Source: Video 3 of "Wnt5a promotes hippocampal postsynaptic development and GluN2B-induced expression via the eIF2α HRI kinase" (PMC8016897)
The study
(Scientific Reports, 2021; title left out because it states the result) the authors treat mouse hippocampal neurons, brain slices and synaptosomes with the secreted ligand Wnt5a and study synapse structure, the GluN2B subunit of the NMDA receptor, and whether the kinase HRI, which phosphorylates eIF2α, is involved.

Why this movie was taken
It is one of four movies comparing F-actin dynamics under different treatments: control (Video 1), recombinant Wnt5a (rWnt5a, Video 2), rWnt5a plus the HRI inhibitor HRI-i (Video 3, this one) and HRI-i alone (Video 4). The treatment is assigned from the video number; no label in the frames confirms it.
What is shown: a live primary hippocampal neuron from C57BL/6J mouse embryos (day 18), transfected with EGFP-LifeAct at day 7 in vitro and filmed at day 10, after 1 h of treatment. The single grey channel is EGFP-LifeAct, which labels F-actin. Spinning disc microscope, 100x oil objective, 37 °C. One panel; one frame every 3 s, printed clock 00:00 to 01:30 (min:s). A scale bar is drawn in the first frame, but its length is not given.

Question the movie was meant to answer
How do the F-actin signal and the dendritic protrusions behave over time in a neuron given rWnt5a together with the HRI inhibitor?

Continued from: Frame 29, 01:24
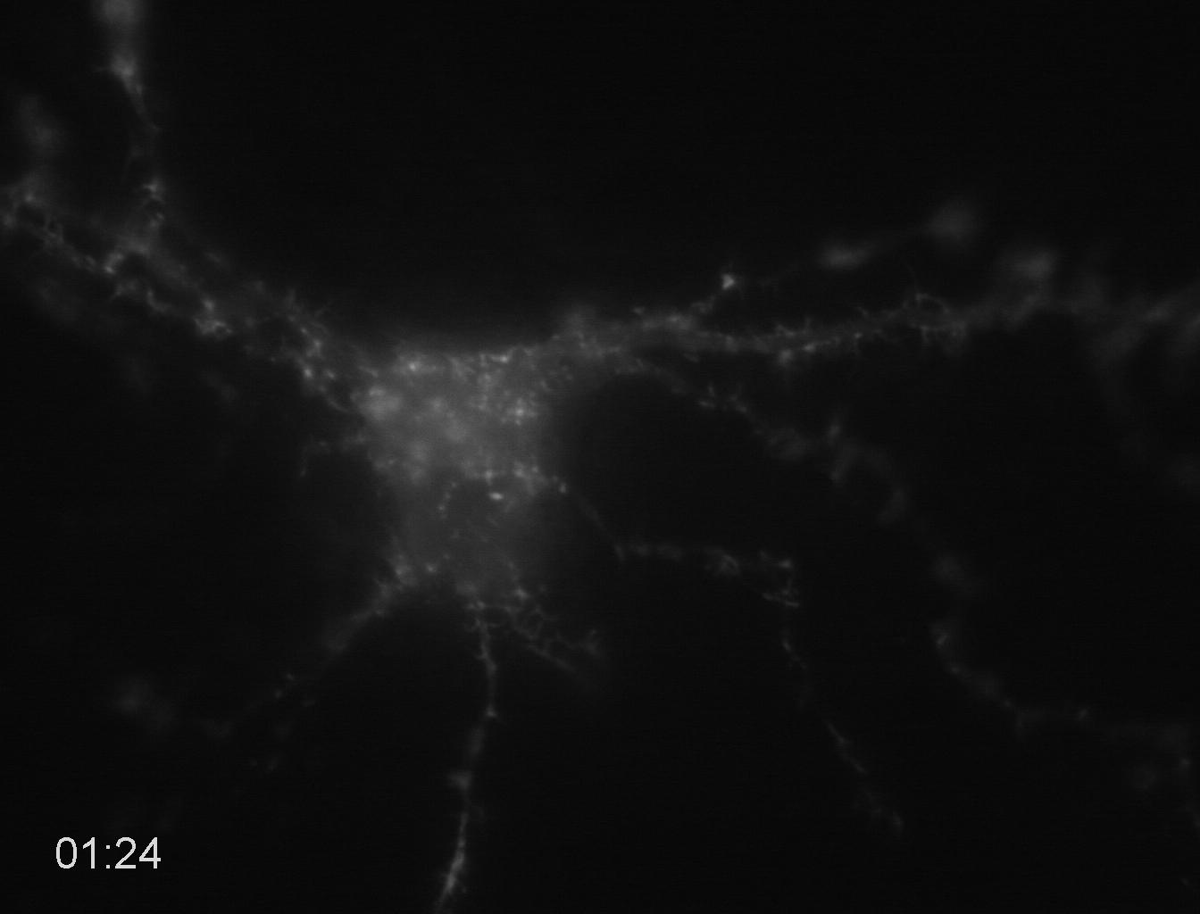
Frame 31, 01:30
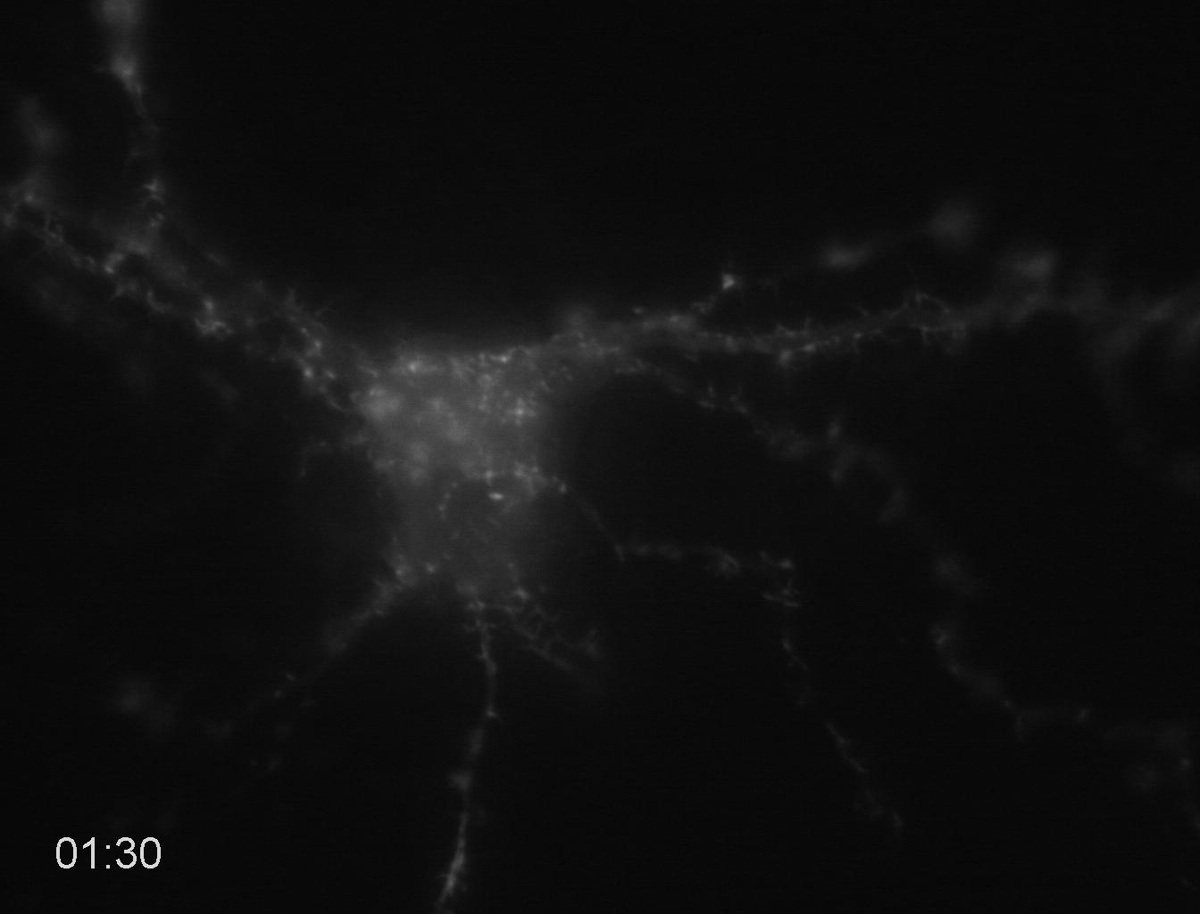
The neuron ends the 90 seconds with its F-actin pattern still recognisable, and no protrusion is clearly gained or lost in these last six seconds. The arch, the bent filopodium, the looped mesh and the spot at the lower edge of the soma all persist.

Over the whole movie, the neuron maintains most protrusions and its cortical actin under the assigned rWnt5a plus HRI inhibitor, with neither collapse nor obvious outgrowth, while a minority of fine protrusions bow, bend, lengthen or shorten. Contact with axons could help hold some protrusions still, since adhesion can anchor their actin, but this is a guess: LifeAct shows only transfected cells, so unlabelled partners would be invisible.

If HRI is needed for a Wnt5a effect on actin, neurons given rWnt5a alone should differ from controls, and this treatment should bring them back toward control behaviour, with HRI-i alone revealing any effect of the inhibitor itself. This movie cannot make that test alone.

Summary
Dendrites of a young hippocampal neuron sample their surroundings with filopodia and immature spines. Actin assembly pushes these protrusions out, while disassembly and rearward flow draw them back. EGFP-LifeAct shows where filaments concentrate, but not how fast they are replaced.

At 00:00, after an hour of the assigned rWnt5a plus HRI inhibitor, F-actin is concentrated in branched dendritic protrusions, in patches over the soma, in a looped mesh beneath it and in puncta along thin neurites. The neuron keeps this layout to 01:30, without collapse or outgrowth, but it slowly reshapes some fine protrusions. A side filopodium on the descending neurite lengthens slightly in the first 12 seconds. Between about 00:12 and 00:36, a strand on the thick dendrite bows into an arch, and one prong of a fork on the bent neurite shortens. From about 00:30, an F-actin strand strengthens along the opposite edge of that dendrite; strands in and beside the mesh follow, and a filopodium bends from about 01:06. About half the LifeAct signal is lost at a similar rate in soma, dendrites and out-of-focus branches, so bleaching is likelier than net actin loss.

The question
The movie answers the question partly. Under the assigned treatment, this neuron keeps its F-actin pattern and most visible protrusions for 90 seconds, with bending, slight lengthening and shortening at a minority of fine tips. Because of the signal loss, absolute F-actin change cannot be judged.

Across the four movies, the fine F-actin pattern of the last seconds matches that of the first with a correlation of about 0.99 in the control neuron, 0.97 with HRI-i alone, 0.87 here and 0.69 with rWnt5a alone. The neuron given rWnt5a alone therefore remodels most, and this one lies between it and the control. That order is what a partial dependence of the Wnt5a effect on HRI would give. It is not proof: there is one neuron per treatment, no pretreatment frames, and the neurons differ in shape, focus and bleaching. Filament turnover and slower remodelling also remain untested.

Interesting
1. The arch on the thick dendrite forms from two puncta already joined by a faint strand at 00:00, so it is probably a strand that bows outward and gains F-actin rather than two free tips that meet. The strand could be one protrusion lying along the shaft or two already in contact; contacts between dendritic filopodia are known in younger cultured hippocampal neurons and usually last an hour or more (PMC3788765). I have moderate confidence in the reshaping and low confidence in its cause, since a small local focus shift could contribute. Faster z-stacks with a membrane marker and labelled axons would test this.

2. The soma keeps bright F-actin patches and small ring-like structures for the full 90 seconds. They could be adhesion sites, endocytic actin or somatic protrusions seen end-on. Their persistence is fairly certain, their identity is not, and brief endocytic patches seem less likely at this lifetime. Imaging with paxillin or clathrin markers, plus photobleaching recovery of labelled actin, would separate these.

3. The thin neurites carry puncta that stay in place from 00:00 to 01:30 while fine tips beside some of them lengthen or shorten. The puncta could be stable actin at future branch points, immature spines or, if a neurite is the axon, presynaptic sites. I am confident that they persist but only guessing at their function. Staining for MAP2, ankyrin-G, synapsin and PSD-95 after filming, with longer imaging of branching, would tell.

